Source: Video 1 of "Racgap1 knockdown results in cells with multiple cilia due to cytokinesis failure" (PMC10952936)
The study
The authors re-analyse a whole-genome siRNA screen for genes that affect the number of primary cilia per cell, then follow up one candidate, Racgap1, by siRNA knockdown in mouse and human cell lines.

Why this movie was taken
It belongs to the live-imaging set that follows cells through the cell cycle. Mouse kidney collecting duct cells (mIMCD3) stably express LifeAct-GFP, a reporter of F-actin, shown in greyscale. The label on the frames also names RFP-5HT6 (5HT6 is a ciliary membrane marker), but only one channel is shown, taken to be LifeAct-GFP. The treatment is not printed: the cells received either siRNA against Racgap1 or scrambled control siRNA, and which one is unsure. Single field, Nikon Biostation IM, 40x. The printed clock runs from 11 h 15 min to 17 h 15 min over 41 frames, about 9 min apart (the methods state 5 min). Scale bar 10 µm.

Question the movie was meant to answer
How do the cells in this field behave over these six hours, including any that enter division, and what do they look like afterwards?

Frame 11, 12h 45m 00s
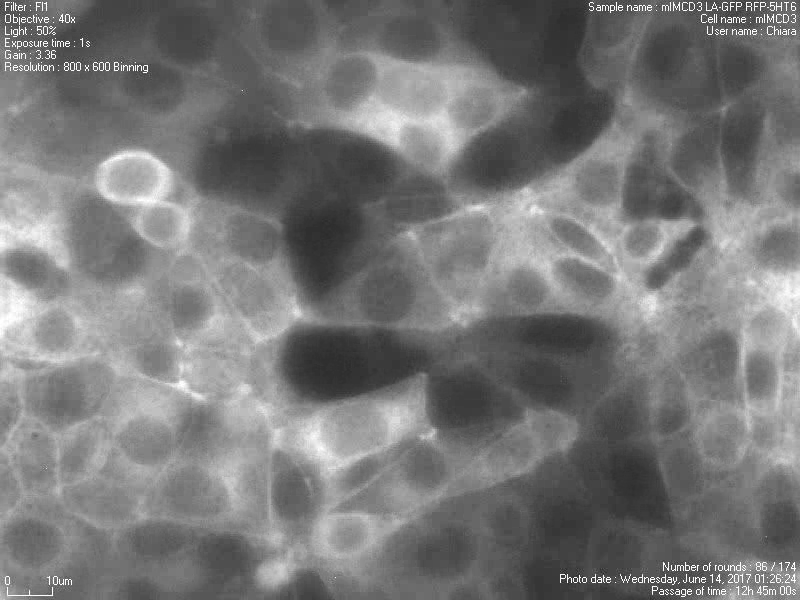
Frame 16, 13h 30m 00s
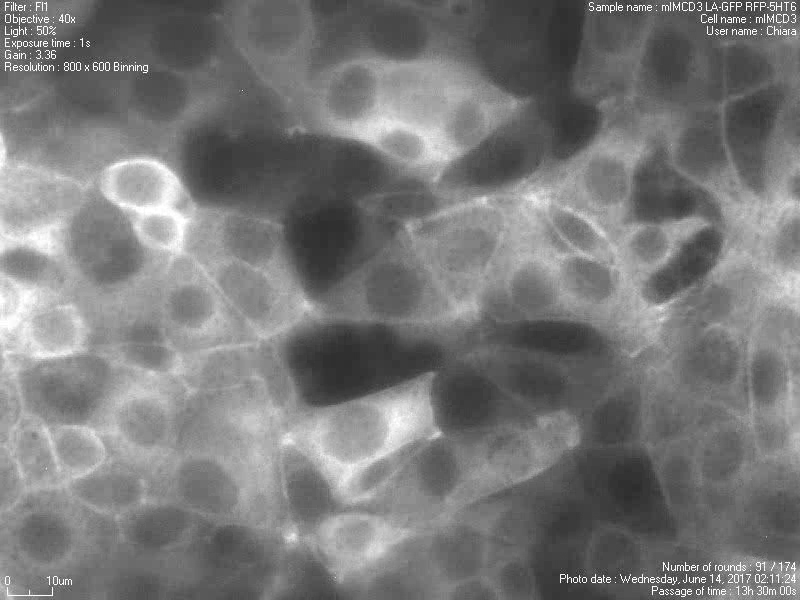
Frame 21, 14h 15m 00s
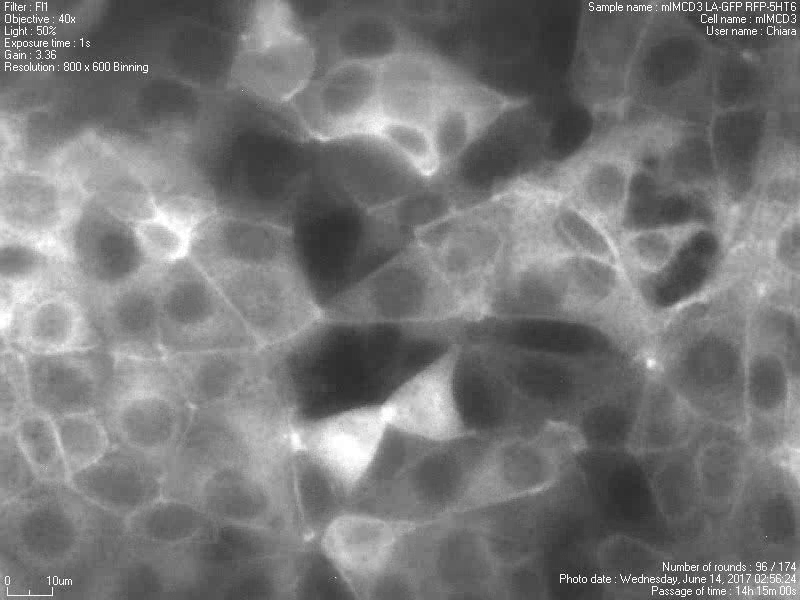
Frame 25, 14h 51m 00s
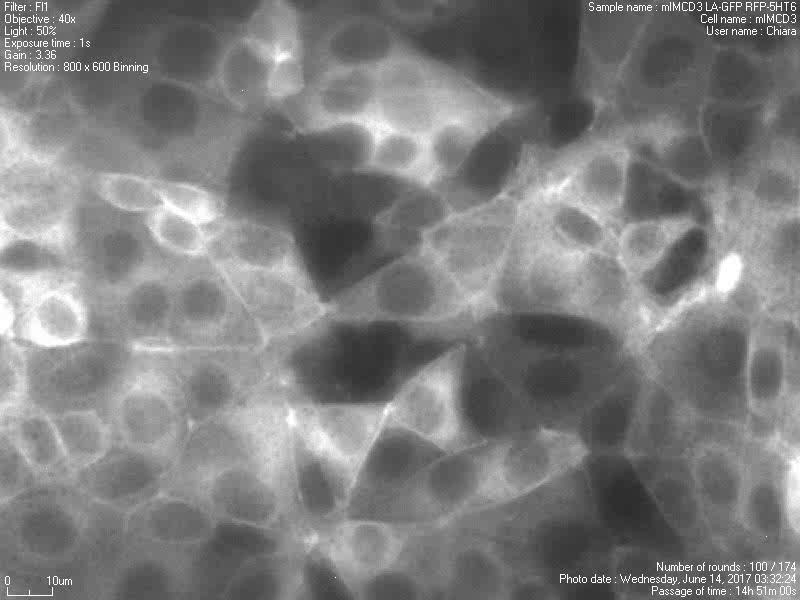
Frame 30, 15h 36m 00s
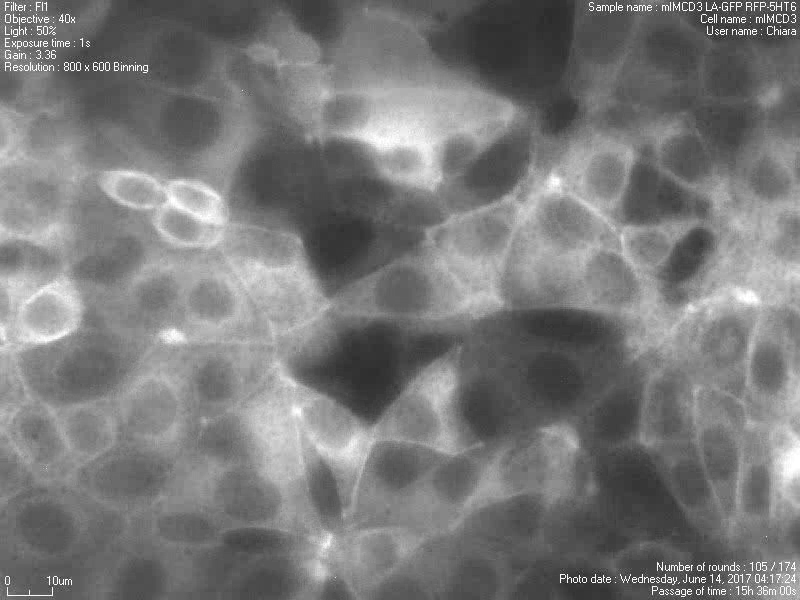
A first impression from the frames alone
A cell that is already round in interphase loses its F-actin rim and swells at probable mitotic entry. Frames show a compact cell with a thick bright rim and a dim nucleus until frame 17; by frames 18-19 there is instead a smooth, evenly bright and visibly wider dome with no comparable rim, which looks split by frame 20. Established knowledge: most adherent cells get rounder and strengthen cortical F-actin at mitosis, so this is close to the opposite sequence. Inference: the rim may be a constricted apical ring over a larger hidden body that rises at mitosis, or simply cytoplasm squeezed around a nucleus whose contrast disappears at envelope breakdown.

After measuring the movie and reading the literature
Bright ring around nucleus vanishes as cell divides
One compact kidney cell with a bright ring turns evenly bright and looks wider as it starts to divide, most likely because its nucleus opens and mixes with the glowing cytoplasm while an out-of-focus part of the cell rises into view; loss of an actin shell was not shown.

What the reader saw is there, in one cell. The upper cell of the ring-bright pair keeps a thick bright ring round a dimmer nucleus up to frame 17. In frame 18 the nucleus is gone and a smooth lens is joined by a blurred body at its upper left; frame 19 shows one dome, frame 20 a split, and by frame 25 two compact ring-bright daughters lie beside the unchanged companion. No focus jump, splice or brightness change elsewhere explains it.

What caused it is untested: there is one event, one widefield plane and one channel. Three tests the images do allow favour an ordinary explanation. First, the ring is no stronger, relative to the nucleus, than plain cytoplasm in cells with no ring: 1.33-1.47 in the target, 1.23-1.48 in the central cell, 1.37 and 1.64 in the s002 cell. Second, both ringless dividing cells measured fill their nuclei in the same abrupt way, the central cell at the same frame as the target. Third, none of the five mitotic or probably mitotic LifeAct cells measured, target included, shows a rim (median index 0.94-1.04), although the same measure finds one in two of two mitotic membrane-marker cells (1.38-1.45). The ring was probably mostly cytoplasm squeezed round a nucleus, its contrast erased at envelope breakdown. That was the reader's own second alternative.

The widening is real as an image: the outline grows about 2-2.5 times. Mean brightness inside it does not fall, so summed signal about doubles, which water uptake would not produce. A blurred halo had been brightening for about 36 minutes. This fits an out-of-focus part of the same cell coming into view, but height was never measured. Published mitotic volume changes are +10-30% or about -30%.

Measurements against this reading: the ring (228-232) is brighter than the later dome (204-216); it matches broad cytoplasm although it is narrow and blurred; the dome edge is too soft to exclude a weak rim; and the lower border stays bright. Some real cortical actin change is therefore possible, but not shown.

Fig. 6a's siScr row very probably shows this movie's central cell, so this is the control. The passages read do not mention the ring cell, and the supplements do not bear on it. Cytoplasmic probe entering the nucleus is a standard sign of envelope breakdown, and confined kidney epithelial cells are known to rise, divide and settle back. The finding is an ordinary division with a striking look and scores low.

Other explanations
1. True loss of a constricted cortical or apical actin ring as main cause: about 8%. For: ring brighter than later dome; ring as bright as broad cytoplasm although narrow. Against: contrast equals ringless cells; loss coincides with nuclear fill-in. Not excluded.
2. Dome is a different, hidden cell: about 8%. For: two layers in frame 18. Against: the lens sits at the ring cell's place and has lost its own nucleus; 2 ring cells become 3, which one division explains. No cell-specific label to prove identity.
3. True swelling as cause of the doubled outline: under 5%. Against: published change is +10-30% (review) or about -30%, and summed signal rose. A modest swelling cannot be measured here.
4. Global focus jump, saturation or splice: under 3%. Local defocus of the raised cell is part of the main reading.

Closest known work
PMC4696517 (opened, passages; nearest): confined mitotic MDCK cells move up out of confinement, divide, and daughters return. Same: squeezed cell, raised division, compact daughters. Differs: micropillars, vertical movement shown; here height is inferred. Left as new: only that a compact ring-bright mIMCD3 cell loses its ring contrast in widefield, one event.
PMC6634967 (opened, passages): in U2OS, NEBD timed by cytoplasmic GFP-tubulin or myosin entering the nucleus, with Lifeact imaged. Same readout principle; it also finds an actin network on the nuclear envelope, which this movie could not resolve.
PMC11744050 (opened, passages): apical rounding of mitotic MDCK cells, x-z views; alpha-catenin mutants.
PMC7423972 (opened, passages): review, stronger cortex and 10-30% swelling.
PMC2198941 (opened, passages): 20-50% volume loss to metaphase in BSC1.
PMC10165398 (search summary only): interphase rounding on detachment.

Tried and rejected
Splice, global defocus, brightness change: none found. Threshold outlines for the top cell, the frame-33 dome and the central cell leaked or were clipped, so their areas are not used. The a check arcs for the dome and frame-18 target gave scattered edges (dome index 0.92-0.93 unreliable); redone with tighter arcs in a check. First 5HT6 positive control missed the cell, re-aimed in a check. Companion-nucleus reference patch invalid because of drift. Integrated intensity as a volume measure rejected: widefield signal depends on focus and neighbours.

